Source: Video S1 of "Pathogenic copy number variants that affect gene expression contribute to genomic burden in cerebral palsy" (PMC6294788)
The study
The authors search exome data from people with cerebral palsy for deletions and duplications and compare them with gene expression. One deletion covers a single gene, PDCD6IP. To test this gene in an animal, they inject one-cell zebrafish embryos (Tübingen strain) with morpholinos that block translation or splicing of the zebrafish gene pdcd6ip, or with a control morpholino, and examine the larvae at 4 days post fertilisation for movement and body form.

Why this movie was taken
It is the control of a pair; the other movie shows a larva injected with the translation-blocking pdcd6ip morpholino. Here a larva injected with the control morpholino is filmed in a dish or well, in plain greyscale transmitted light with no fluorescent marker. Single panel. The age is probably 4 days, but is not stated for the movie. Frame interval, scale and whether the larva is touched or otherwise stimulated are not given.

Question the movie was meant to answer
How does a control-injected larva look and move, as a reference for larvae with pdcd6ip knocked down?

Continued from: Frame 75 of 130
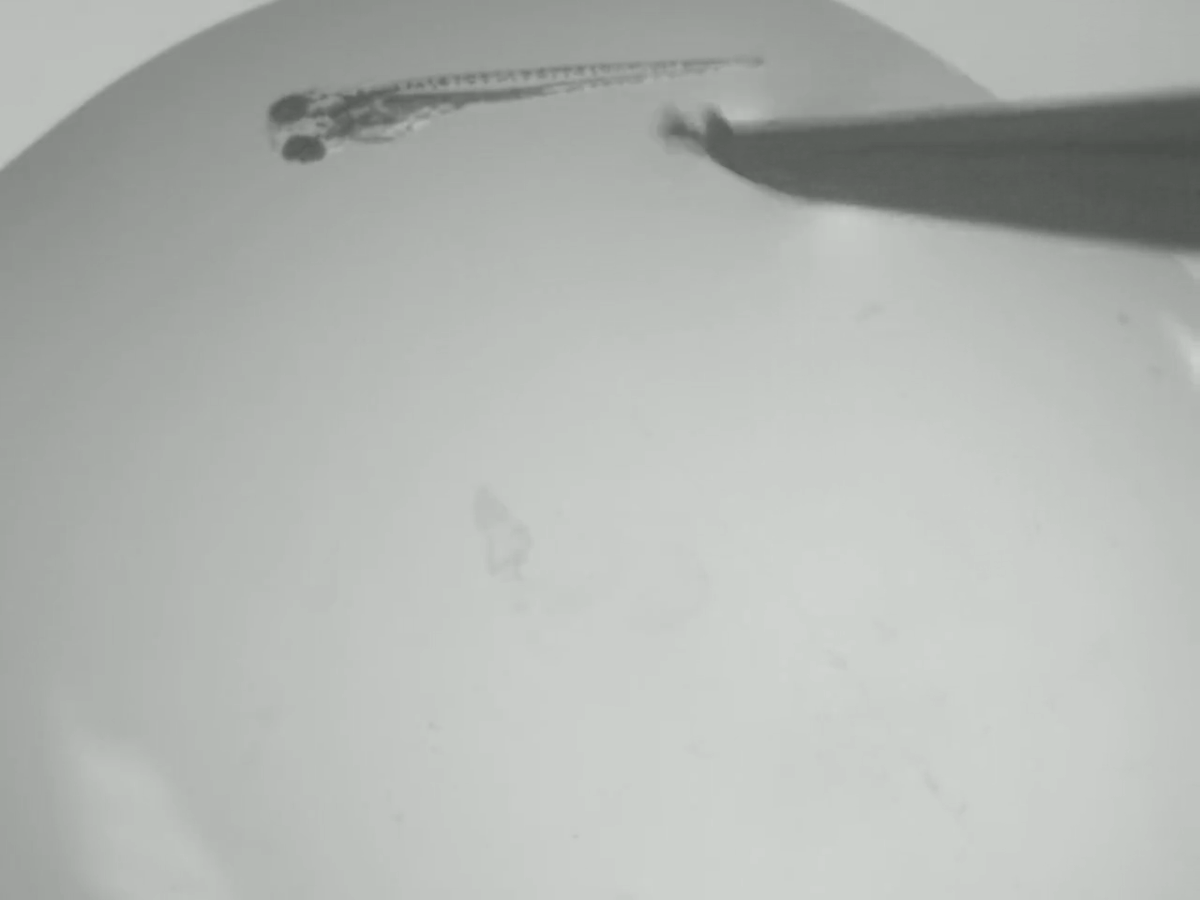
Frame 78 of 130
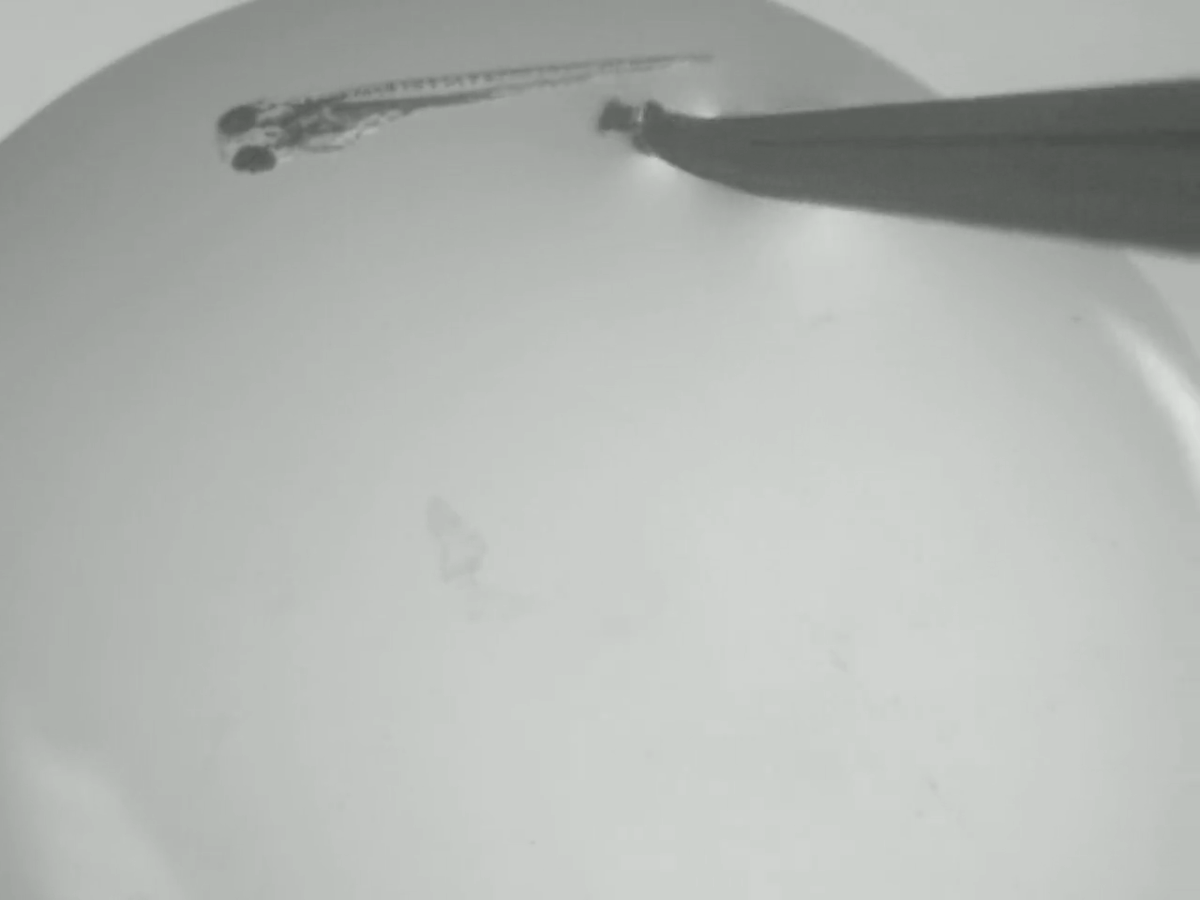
The larva has not swum: it is carried along passively while its spinal circuits remain visibly quiet. It shifts headward by about a tenth of a body length, but the debris on the dish floor and the dish rim shift almost equally, including a slight rotation, and no bend travels along the trunk or tail. The dish has therefore moved beneath the camera, probably nudged by the probe or the hand holding it, and the shift slows toward the end.

New bright patches beside the sharper probe tip suggest that the meniscus now reaches it, so the tip is probably in the water. It advances slightly relative to the larva along the belly side of the tail, still leaving a narrow gap. The moving dish may also stimulate the inner ear's otolith organs, and the probe's flow the lateral line. Neither has evoked a visible escape, so these cues are probably too gradual to bring Mauthner cells to threshold. Touch, and with it motor competence, remains untested.

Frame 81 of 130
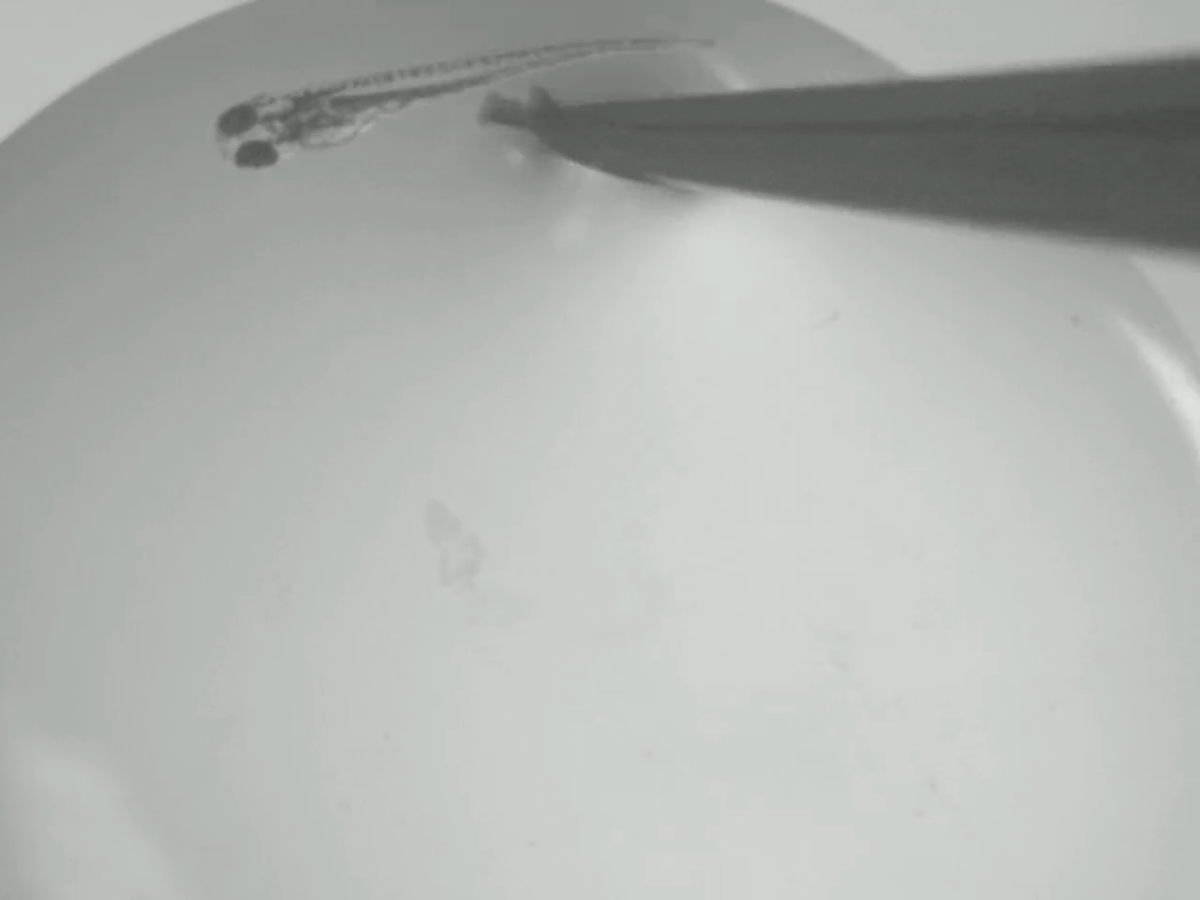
The larva's tail appears to bow gently away from the probe, but much of this change is probably optical rather than muscular. The apparent deflection builds over three frames as the probe slides along the belly side of the tail, and the mid-tail shifts by roughly a twenty-fifth of a body length. At the same time the two eyes appear to draw closer together, and specks on the dish floor on the other sides of the probe also shift slightly away from it. A head cannot shrink and the floor cannot bow, so the water surface dented by the probe is bending the view outward all around the contact.

Some real deflection of the flexible tail by pushed water, or by the probe itself, may be hidden within this distortion, and a weak contraction cannot be excluded. There is no head turn or deep C-shaped bend of the kind Mauthner-driven escapes produce in other larvae.

A narrow gap is still visible, so contact is uncertain. Lateral line neuromasts along the tail, and skin touch neurons if it is touched, now probably receive their strongest input yet, without a clear escape.

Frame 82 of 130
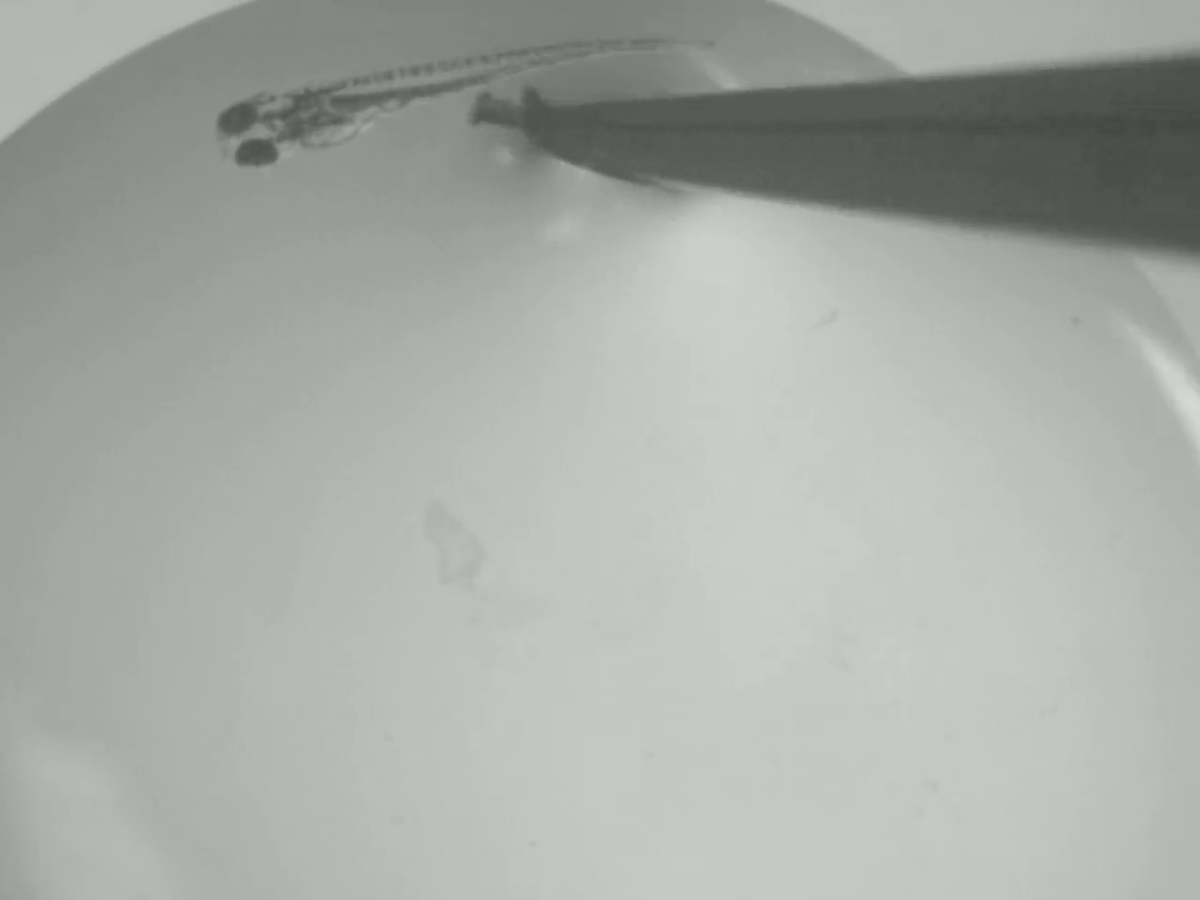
The larva holds the gentle bow in its tail without deepening or releasing it, and its head stays in place, so no escape has begun. The probe tip slides headward by only about a fiftieth of a body length and now lies beside the middle of the body, still with a narrow gap from the skin in this view.

A bend that stops growing when the probe's advance is this small fits the passive or optical explanation better than a muscle-driven turn. In zebrafish larvae generally, a Mauthner-triggered bend quickly deepens into a C shape and swings the head. With an unknown frame interval, though, one step is weak evidence, and a slow, weak contraction remains possible.

Lateral line neuromasts along the trunk and tail probably still sense some flow, apparently below the escape threshold. Contact remains unconfirmed, so this stillness does not yet test touch sensitivity or motor competence.

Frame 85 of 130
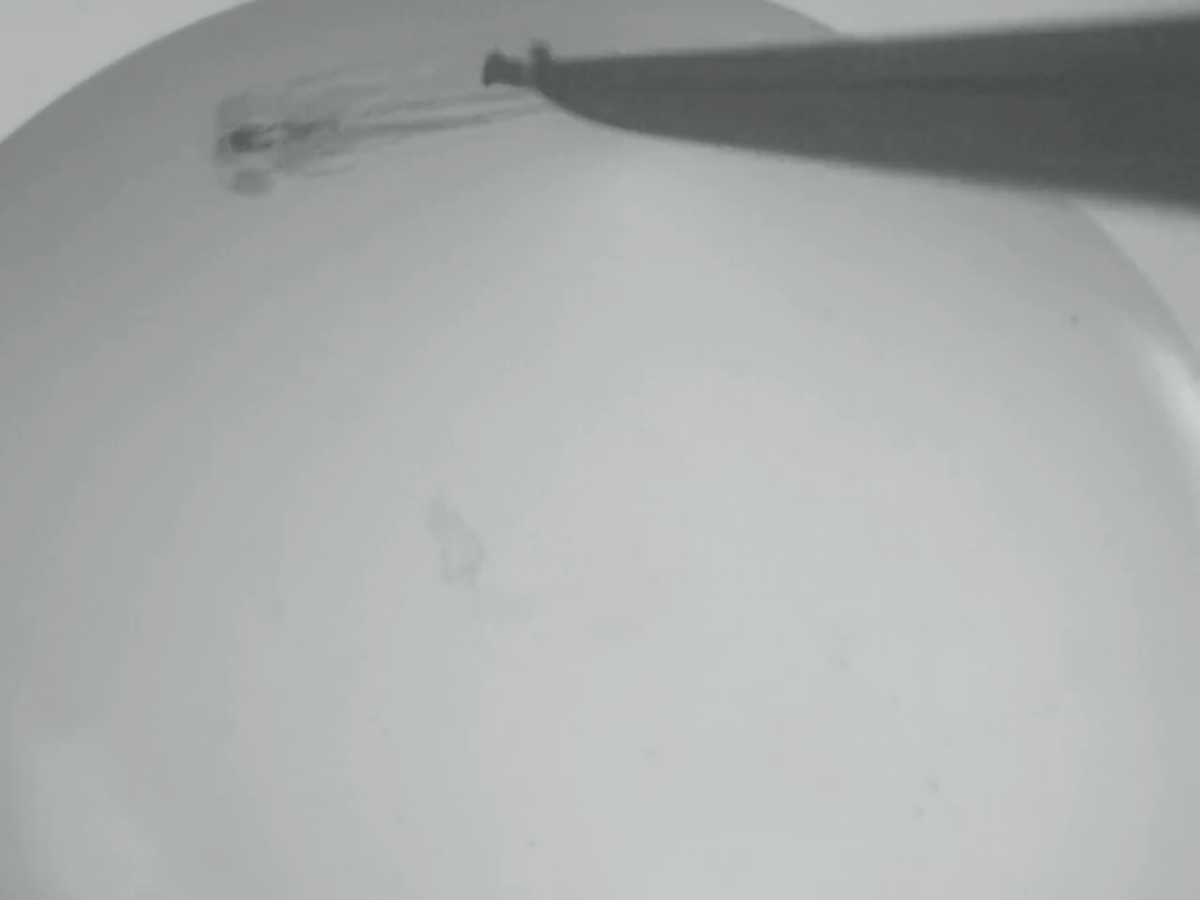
The larva's image jumps and smears for the first time, but the probe leaving the dented water surface could account for much of this. Through frame 83 its posture is almost unchanged. In frame 84 the probe starts a quick sweep, the tail blurs and the eyes look squeezed closer together, as the distortion peaks. By frame 85 the probe has moved to the back side and the bright patches of the dented surface have vanished. The whole body is now smeared into several faint copies, with the eyes about a twentieth of a body length toward the belly side.

The debris springs back slightly in the same frame, which shows the distorted view relaxing. The larva's jump is several times larger than the debris shift; its position nearer the probe may explain that, or the larva itself may have moved.

The probe tip overlies the line where the mid-body lay, so contact is possible, although the tip may be above the larva. Touch there would excite Rohon-Beard or dorsal root ganglion neurons, which drive spinal and hindbrain circuits. A rapid flick is therefore possible, but the head has not advanced and no C-shaped bend is resolved.

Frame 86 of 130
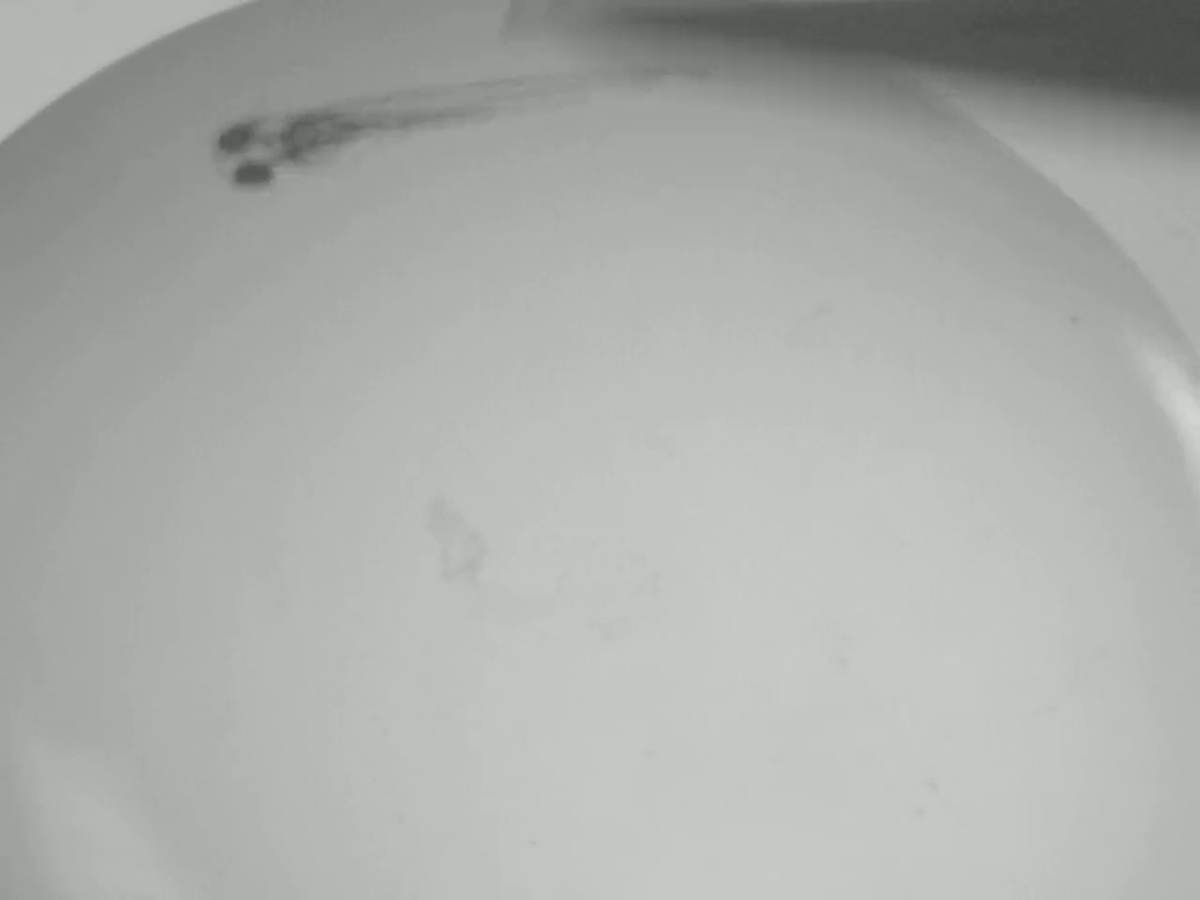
The larva has not swum away, but it has been displaced. The eyes are now recognisable and lie about a twenty-fourth of a body length toward the belly side of the resting place they held before the probe entered, once the dish shift is allowed for. The trunk and tail lie almost straight but are still blurred, more so than the eyes.

The probe has pulled back from the mid-body toward the dish rim on the back side, so the larva moved the opposite way and was not dragged along by it. Water rushing back as the probe lifted could have pushed the body. A short left-right flick, driven by skin touch neurons through the spinal circuits, would also displace it slightly and leave the tail blurred. Light bent by a still-moving surface may add to the blur, because the eyes still appear a little close together.

Escapes in larvae of this age generally last only a fraction of a second, so the unknown frame interval could hide one, but a vigorous escape would usually carry the head much farther.

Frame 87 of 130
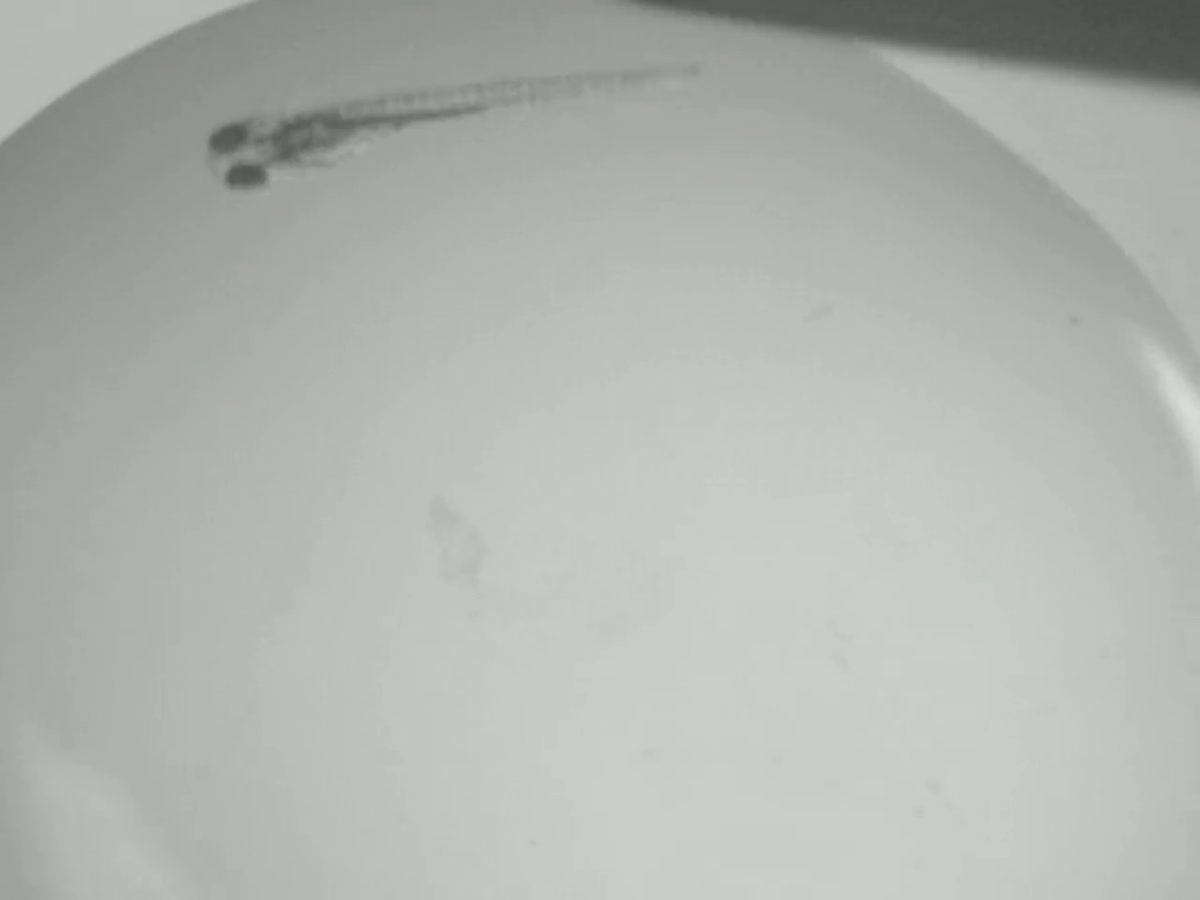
The larva keeps a straight posture and moves slightly headward instead of swimming off, as the probe withdraws to the dish rim. It advances by about a seventieth of a body length in this frame while the debris stays fixed, so the dish is not carrying it. That is too little for a normal swim bout. It could be a weak push of the tail, passive drift in the disturbed water, or the view still settling as the surface calms.

The eyes are now clear, but the trunk and tail remain pale and softened, with fine repeating marks along the trunk that are probably muscle segments or pigment rows. A tail that was still moving, or an uneven water surface above it, would both leave the trunk less distinct than the head.

Touch neurons, if excited, have therefore not triggered sustained swimming, and motor competence remains unproven. The straight body at least suggests that the notochord and muscle were not visibly damaged.

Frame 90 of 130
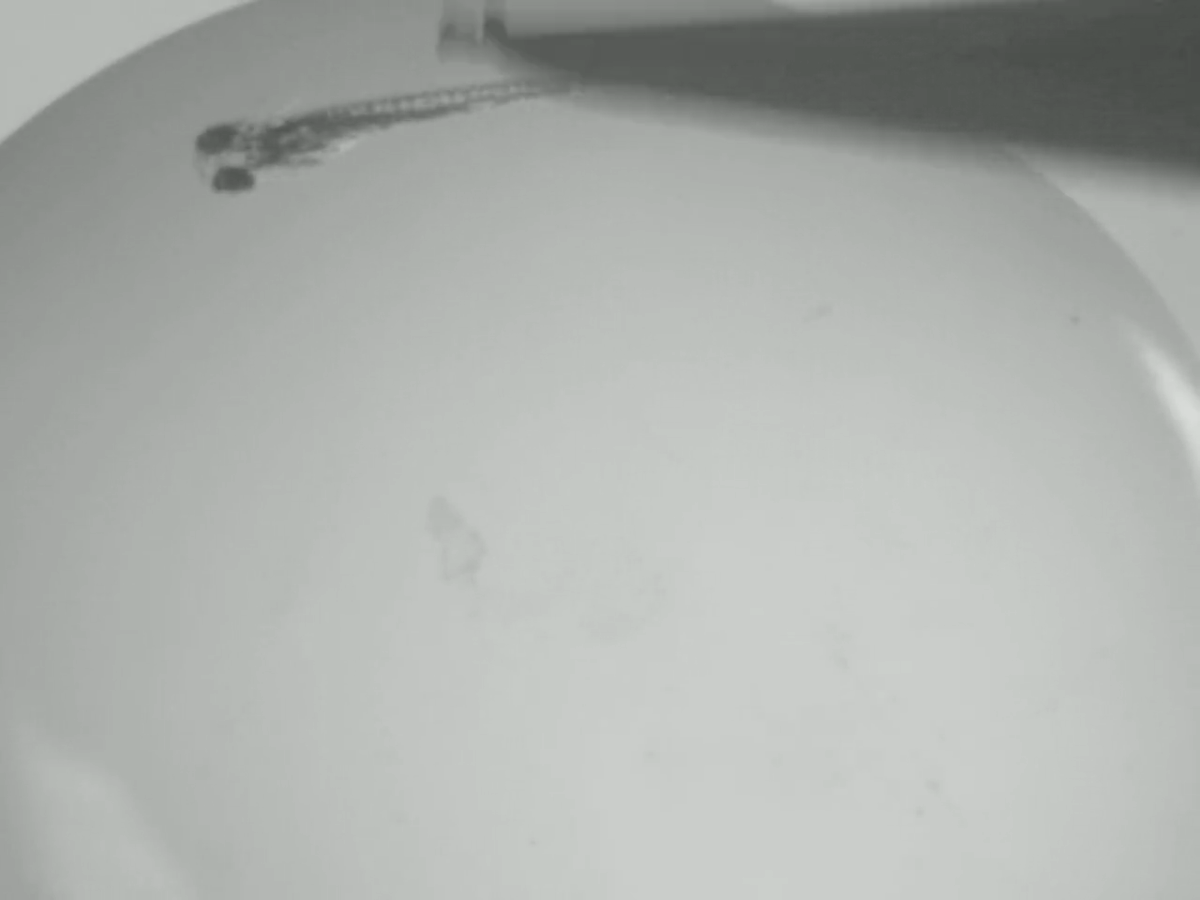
The larva glides a little farther headward and comes to rest before a second stimulus arrives. Its forward creep, about a sixtieth of a body length by frame 88, shrinks by frame 89 and has stopped by frame 90, while the debris stays fixed. In all it now lies about a seventeenth of a body length from its resting place before the first probe contact, displaced toward the belly side and then headward. Because the view of the dish floor has been steady since frame 86, this net shift is probably a real movement, either passive drift or the coast after a weak tail flick. No body bend is seen to decide between them. Pigment detail sharpens through frame 89 as the movement dies away.

The probe hovers near the rim until frame 89, then sweeps in by frame 90, its tip now on the back side, level with the mid-body. Its shaft hides roughly the rear quarter of the tail, so touch or a flick there could be missed. Lateral line neuromasts and possibly skin touch neurons may now be newly stimulated, but a response may not have had time to appear, so motor competence remains unproven.

